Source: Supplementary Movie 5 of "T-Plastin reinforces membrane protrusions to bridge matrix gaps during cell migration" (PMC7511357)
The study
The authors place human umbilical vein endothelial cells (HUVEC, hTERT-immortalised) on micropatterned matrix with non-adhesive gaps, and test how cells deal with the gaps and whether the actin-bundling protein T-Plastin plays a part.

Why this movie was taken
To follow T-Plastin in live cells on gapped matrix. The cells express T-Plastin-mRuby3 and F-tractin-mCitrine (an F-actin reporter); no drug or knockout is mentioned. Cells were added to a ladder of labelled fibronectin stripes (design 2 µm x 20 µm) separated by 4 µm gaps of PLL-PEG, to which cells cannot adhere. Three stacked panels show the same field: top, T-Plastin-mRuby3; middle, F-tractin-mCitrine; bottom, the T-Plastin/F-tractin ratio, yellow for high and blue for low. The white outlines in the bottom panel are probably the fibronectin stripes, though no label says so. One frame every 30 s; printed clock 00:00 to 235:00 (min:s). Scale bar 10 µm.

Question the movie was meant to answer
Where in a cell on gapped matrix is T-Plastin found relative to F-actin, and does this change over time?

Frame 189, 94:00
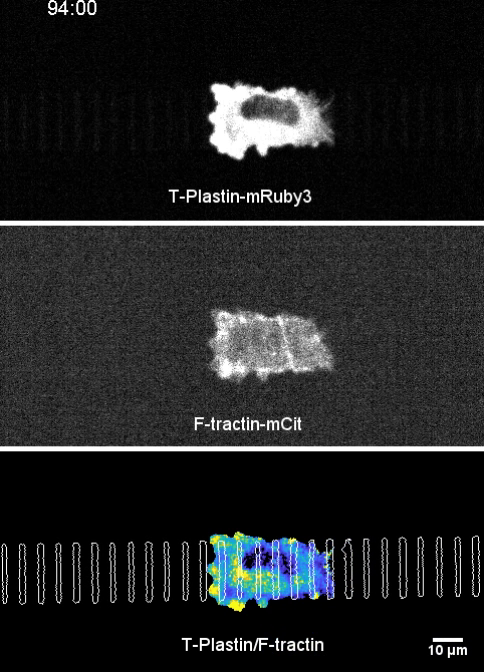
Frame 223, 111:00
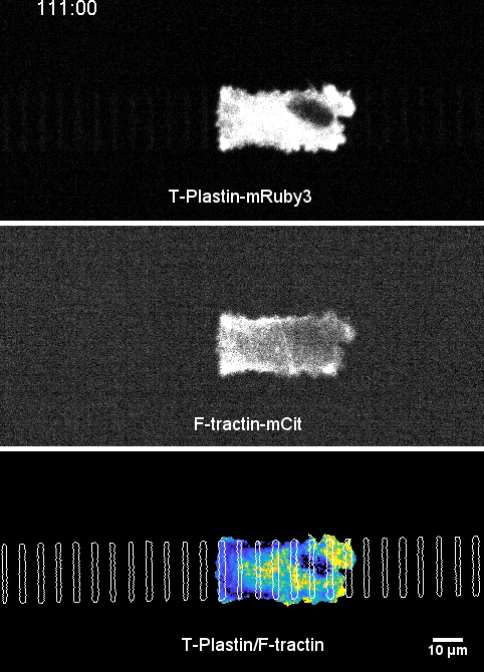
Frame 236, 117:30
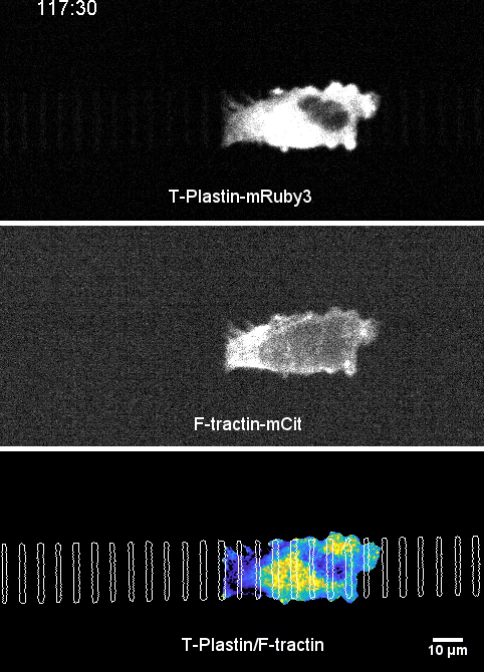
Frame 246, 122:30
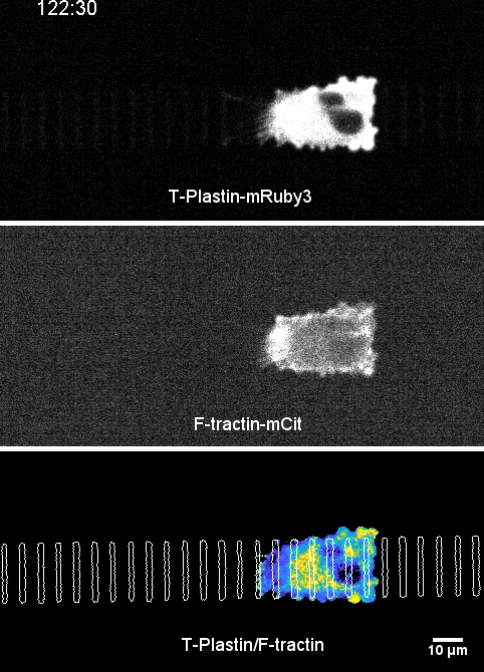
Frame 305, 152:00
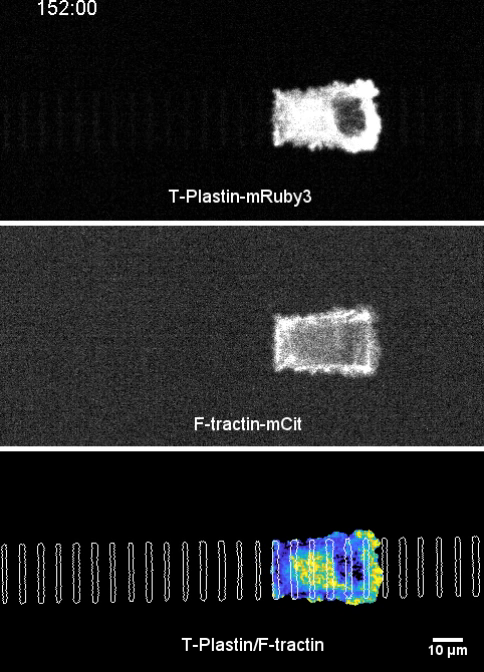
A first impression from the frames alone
Lasting migration occurs only with the nucleus at the rear; the run with the nucleus near the front stalls, pauses and reverses. Seen: by 114:00-122:30 (229-246) the nucleus sits close to the temporary front with the T-Plastin-rich cytoplasm behind it. That run stops, the cell pauses to about 152:00, and the old rear then surges. The nucleus-to-cytoplasm axis does not flip. The second reversal simply turns the same arrangement into a nucleus-rear cell, which then steps persistently from 172:30 to 235:00. Inference: an internal axis, for example centrosome or Golgi in the T-Plastin-rich pool, could bias which end becomes the stable front, with edge lobes only testing directions. Known: many migrating cells keep the nucleus behind the centrosome. Alternative: the nucleus lies at the rear only because the front moved away from it. The stalled nucleus-rear step at 94:00-101:00 also shows that the arrangement is not sufficient.

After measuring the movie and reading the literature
Rear nucleus accompanies one lasting run, without predicting it
In the one cell filmed, the nucleus trails during the only lasting run, but of two runs that began with it at the rear only one lasted, and it sat on the same side through about 95 minutes of standing still, so its position alone did not foretell the run.

Question: does the side on which the nucleus lies decide whether this endothelial cell keeps going? The test this needs, offset against the next run in many cells, with a centrosome or Golgi marker, cannot be run: there is one cell with three runs, and 0 of 5 other movies opened allow it.

The nucleus excludes T-Plastin and was followed in every frame. Part of the description stands. From about 110 min the nucleus lies right of the cell centre and stays there. The rightward run (102-126 min, +20 um) ends with the nucleus near the front, the cell pauses, and from about 170 min it moves left for 66 um with the nucleus behind.

The generalisation does not stand. Two runs began nucleus-rear and one lasted: the leftward run at 70-94 min began at +7 um and stopped after 15 um, the nucleus becoming central. The nucleus was right of centre in two of three pauses (0-70 and 126-152 min). The stall at 94-102 min is a central-nucleus case. No run clearly began nucleus-forward: the rightward one began central, and the nucleus crossed the cell in about 6 min before the edges moved much. The forward arm of the comparison is therefore empty.

In the last run the nucleus-to-rear distance stays at 12-15 um while nucleus-to-front goes from 26 to 49 um. At 170-175 min area rises from about 870 to 1095 um2 and the knobbly rim gives way to a flat ruffling front. I infer that this change of state explains the persistence and the nucleus trails; cause is untested, and spreading and surge are simultaneous.

Evidence against my reading: the nucleus was already off-centre before the surge, and its relative position changed little (0.44 to 0.55); it did not trail increasingly in the other two runs; offset leading velocity by 18-24 min correlates at about -0.6; and the final front is on the nucleus-free side. A weak bias is therefore possible. Footprints and random switching also remain.

The source paper shows the surge in Fig. 5a for T-Plastin enrichment and does not discuss nuclear position or reversals in the text searched; its other figures were not opened as images. The nearest known work found that the nucleus-Golgi axis aligns with effective movement in RPE1 cells but that the starting axis did not predict escape direction; a rearward nucleus is usual in polarising fibroblasts. What is left as new is one anecdote on gapped stripes.

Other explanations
1) Internal nucleus-centrosome/Golgi axis as a weak bias (the reader's view). For: nucleus right of centre for 60 min before and all through run 3; offset-leading correlation; axes align with movement in RPE1 cells (PMC8963884). Against: 2 of 3 pauses and 1 failed run with the same geometry; in RPE1 the initial axis did not predict escape direction. No marker here. About 15%.
2) Footprint or previously covered matrix: run 2 stops with its right edge at 125.7 um, one stripe beyond the earlier 120 um, and in run 3 the left edge lingers about 4 min near 70 um, close to its earlier extreme of 69.7 um (PMC8257581). Against: stripes are only 6 um apart, and run 3 then covers over 50 um not visited in the film. About 10%.
3) Random switching among motile states, as on lanes (PMC11062138). Cannot be excluded with 3 runs and overlaps with the best explanation. About 15%.
4) Tracking or display artefact: unlikely for the nucleus path (dark, clear nucleus; no drift); clipping does affect the ratio pool and the rim ratio.

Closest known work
PMC8963884 (opened), nearest: RPE1 cells; nucleus-Golgi axis aligns with effective movement, but the axis at the start did not predict escape direction (36 cells). Same: internal axis against persistent motion, passive alternative considered. Differs: Golgi marked, round patterns and free motion. Left as new here: only an anecdote, one endothelial cell on gapped stripes.
PMC11062138 (opened): review of 1D lanes tracking front, nucleus and back; coexisting states, spontaneous reversals. Differs: continuous lanes.
PMC8257581 (opened): reversals ruled by footprints. No nuclear predictor in the passages read.
PMC7463699 (opened): nucleus moves to the rear in polarising fibroblasts.
PMC5898915 (abstract only): endothelial cells still polarise and move after centrosome loss, which weakens a centrosome axis.
PMC7511357: source paper.

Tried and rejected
Lagged correlation of offset with velocity: before 165 min about +0.6 with velocity leading by 12 min, and about -0.6 with offset leading by 18-24 min; over the whole film -0.7 at 24 min lead. The latter goes against my reading. I give it little weight because it rests on 3 runs of one cell, any back-and-forth record gives such lags, and no null distribution was computed. First nucleus segmentation picked the dark lamella in some late frames and was replaced by continuity tracking. First script returned nothing. Duplicated frames and drift excluded.

